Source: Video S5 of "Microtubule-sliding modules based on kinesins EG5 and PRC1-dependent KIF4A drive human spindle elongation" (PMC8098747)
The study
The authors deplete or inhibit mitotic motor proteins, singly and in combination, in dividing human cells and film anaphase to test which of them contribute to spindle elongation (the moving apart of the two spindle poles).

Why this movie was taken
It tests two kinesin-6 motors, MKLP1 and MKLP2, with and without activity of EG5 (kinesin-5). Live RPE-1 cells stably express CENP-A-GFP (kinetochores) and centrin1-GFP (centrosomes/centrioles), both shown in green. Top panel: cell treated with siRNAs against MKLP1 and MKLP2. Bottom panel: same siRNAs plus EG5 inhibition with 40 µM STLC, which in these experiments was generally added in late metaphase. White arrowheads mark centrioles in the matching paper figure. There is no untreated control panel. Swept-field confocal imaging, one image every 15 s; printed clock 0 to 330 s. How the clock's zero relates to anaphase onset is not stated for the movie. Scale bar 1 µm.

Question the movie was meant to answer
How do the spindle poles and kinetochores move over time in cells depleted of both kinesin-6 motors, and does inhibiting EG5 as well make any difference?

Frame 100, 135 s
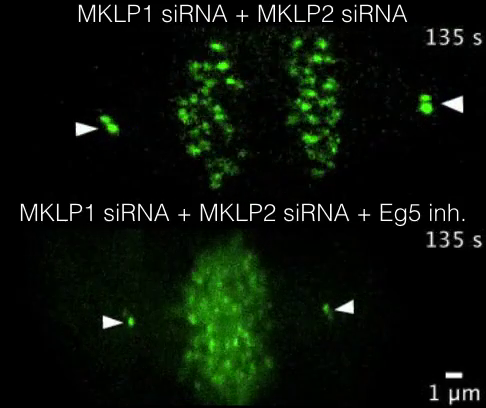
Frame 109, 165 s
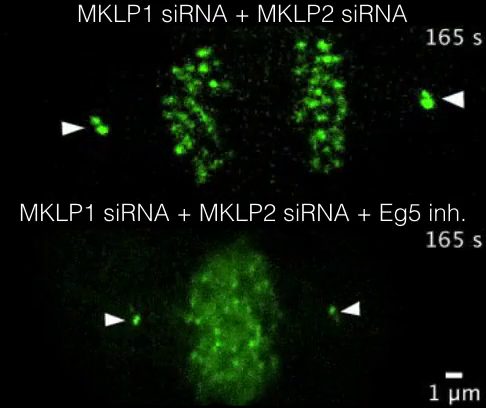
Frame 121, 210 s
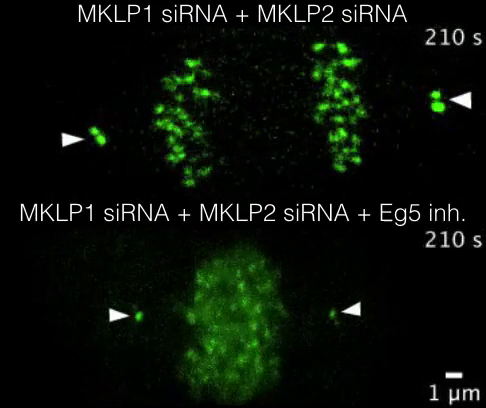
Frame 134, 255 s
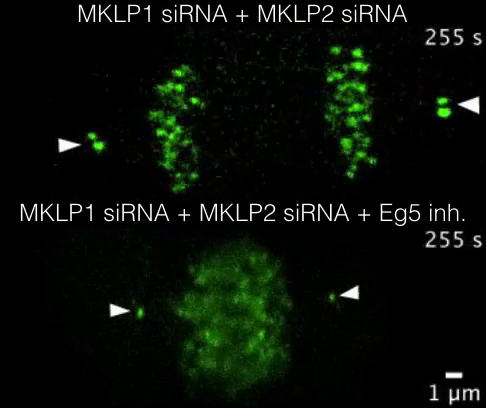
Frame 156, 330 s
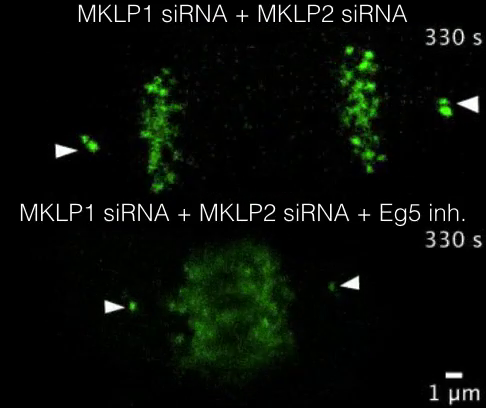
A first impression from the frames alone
Anaphase A itself, not only anaphase B, looks several-fold slower with EG5 also inhibited. Seen: in the upper cell the sister sets go from about 3 to 4.8 µm apart in 30 s, each ending about 0.7 µm nearer its pole (about 1.4 µm/min of k-fibre shortening). In the lower cell the densest parts take about 75 s to go from about 3 to 4 µm, with poles nearly still, so k-fibre shortening is about 0.3-0.4 µm/min at most. Even the upper cell's fastest pole separation cannot account for this difference. Known: losing midzone sliding motors should mainly slow pole separation, while k-fibre depolymerisation should continue. Inference: inhibiting EG5 in a kinesin-6-depleted cell may also slow poleward chromosome movement, through weaker flux, k-fibres bridged to a midzone that does not slide, or resistance from chromosome arms crowded in a short spindle. Incomplete cohesin cleavage, ectopic CENP-A or poor cell health are alternatives. The background question concerns pole separation and does not predict this.

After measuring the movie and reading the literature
Slower chromosome-to-pole movement, already plotted by the authors
In the one filmed cell lacking two kinesin-6 motors with EG5 blocked, chromosomes approached the poles roughly half as fast as in the one comparison cell, but the paper already plots slowed poleward movement for this treatment, and neither its averages nor a similar cell in another movie show that blocking EG5 causes a several-fold loss.

Sisters part in anaphase as kinetochore fibres shorten (anaphase A) and poles separate (anaphase B). The lead claims that blocking EG5 in a kinesin-6-depleted cell slows anaphase A several-fold. Two things speak against it first: a similar cell in another movie is not slow, and the leading edges of the kinetochore sets show much less difference than the set centres.

Seen, in 1 cell against 1: in the upper cell each set nears its pole at 0.54-0.71 µm/min over the two minutes after the visible split, depending on background handling; the quoted 1.4 is the top estimate for one 30-second window. In the lower cell it is 0.2-0.3 while the poles stay near 12.4 µm apart. The ratio is about 1.8-2.5 by set position, but only 1.6 by leading edge after the split and close to 1 at matched clock time. Degrading the upper cell to the lower cell's contrast leaves its rate unchanged, so blur is not the cause; strong noise could mimic it and tilt was not tested.

It repeats in 1 of 2 other double-treatment cells. PRC1 siRNA plus EG5 inhibitor hardly shortens its fibres after the split; KIF4A siRNA plus EG5 inhibitor, on an equally short spindle, shortens at 0.68 µm/min. So EG5 inhibition with blocked elongation does not slow anaphase A in every cell.

The source largely covers it. Figure S4D plots poleward velocity for exactly this treatment, about 0.53 against 0.8 µm/min in control, P<0.001, and the text says anaphase A was slower but not stopped for PRC1 plus EG5. The kinesin-6-only group is not plotted. Half of kinetochore minus pole separation gives 0.82 for control, as plotted, and about 0.53 for kinesin-6 siRNA alone. The doubly treated value is 0.53 as plotted or 0.36 by the same arithmetic. EG5 inhibition thus adds nothing to about a third; this is inference from plotted means.

Mechanism is untested. Less midzone sliding (Figure S7) and lower k-fibre flux after MKLP1 loss in metaphase make a link plausible. Late or incomplete sister separation in this cell would also fit, since the split is visible only near 150 s and leading edges outrun the centres.

Conclusion: a slow individual within a published distribution. The several-fold EG5 effect is not supported; a modest one is not excluded. Single-kinetochore tracks in kinesin-6-only and doubly treated cells, aligned to the split, would decide.

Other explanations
1. EG5 inhibition directly slows anaphase A several-fold when kinesin-6 is missing (about 8%). For: this pair; slow EG5i-alone and PRC1+EG5i cells; Fig S7 shows less midzone sliding with EG5i on this background, a possible route. Against: KIF4A+EG5i cell at 0.68; population means; edge measure.
2. Shorter spindle and k-fibres before the split (kinetochore-pole 4.6 against 7.1 µm at split) (about 20% as main cause). For: lower and PRC1+EG5i cells are short and slow. Against: KIF4A+EG5i starts at 4.4 µm and is not slow.
3. Incomplete or asynchronous sister separation, or poor health (about 20%). For: visible split near 150 s, whereas the Fig 4A layout suggests onset near 30 s; leading edges advance more than set means, as lagging or unsplit kinetochores would give. Against: both sets keep separating.
4. Measurement artefact as the main cause (about 10%). For: two-means reads about 2.7 µm even in metaphase; strong noise can mimic slowing; depth tilt untested. Against: contrast-matched degradation leaves the upper rate unchanged.
These overlap, so the figures need not sum to 100.

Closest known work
PMC8098747 (source, opened with supplement) is the nearest: same treatment and reporter, poleward velocity significantly slower than control. Left over: only the unplotted comparison with kinesin-6 siRNA alone.
PMC9364240 (opened, passages): MKLP1 depletion lowers k-fibre and bridging-fibre flux in human metaphase spindles; metaphase only, no kinesin-6+EG5 combination in the passages read.
PMC5372008 (not opened, abstract only): review of anaphase A.

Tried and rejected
A first pole tracker jumped to kinetochores or lost poles in the other movies and was replaced by one anchored on the printed arrowheads. The PRC1 siRNA track kept 18 points and gave no rate. My earlier statement that outer-edge displacement in the lower cell was small was wrong: the edges advance 0.30-0.42 µm/min, and this is now reported as evidence against. A first degradation test used arbitrary noise; a contrast-matched one was then run. Absolute rates depend on background handling (upper cell 0.54 or 0.71 in the same window).

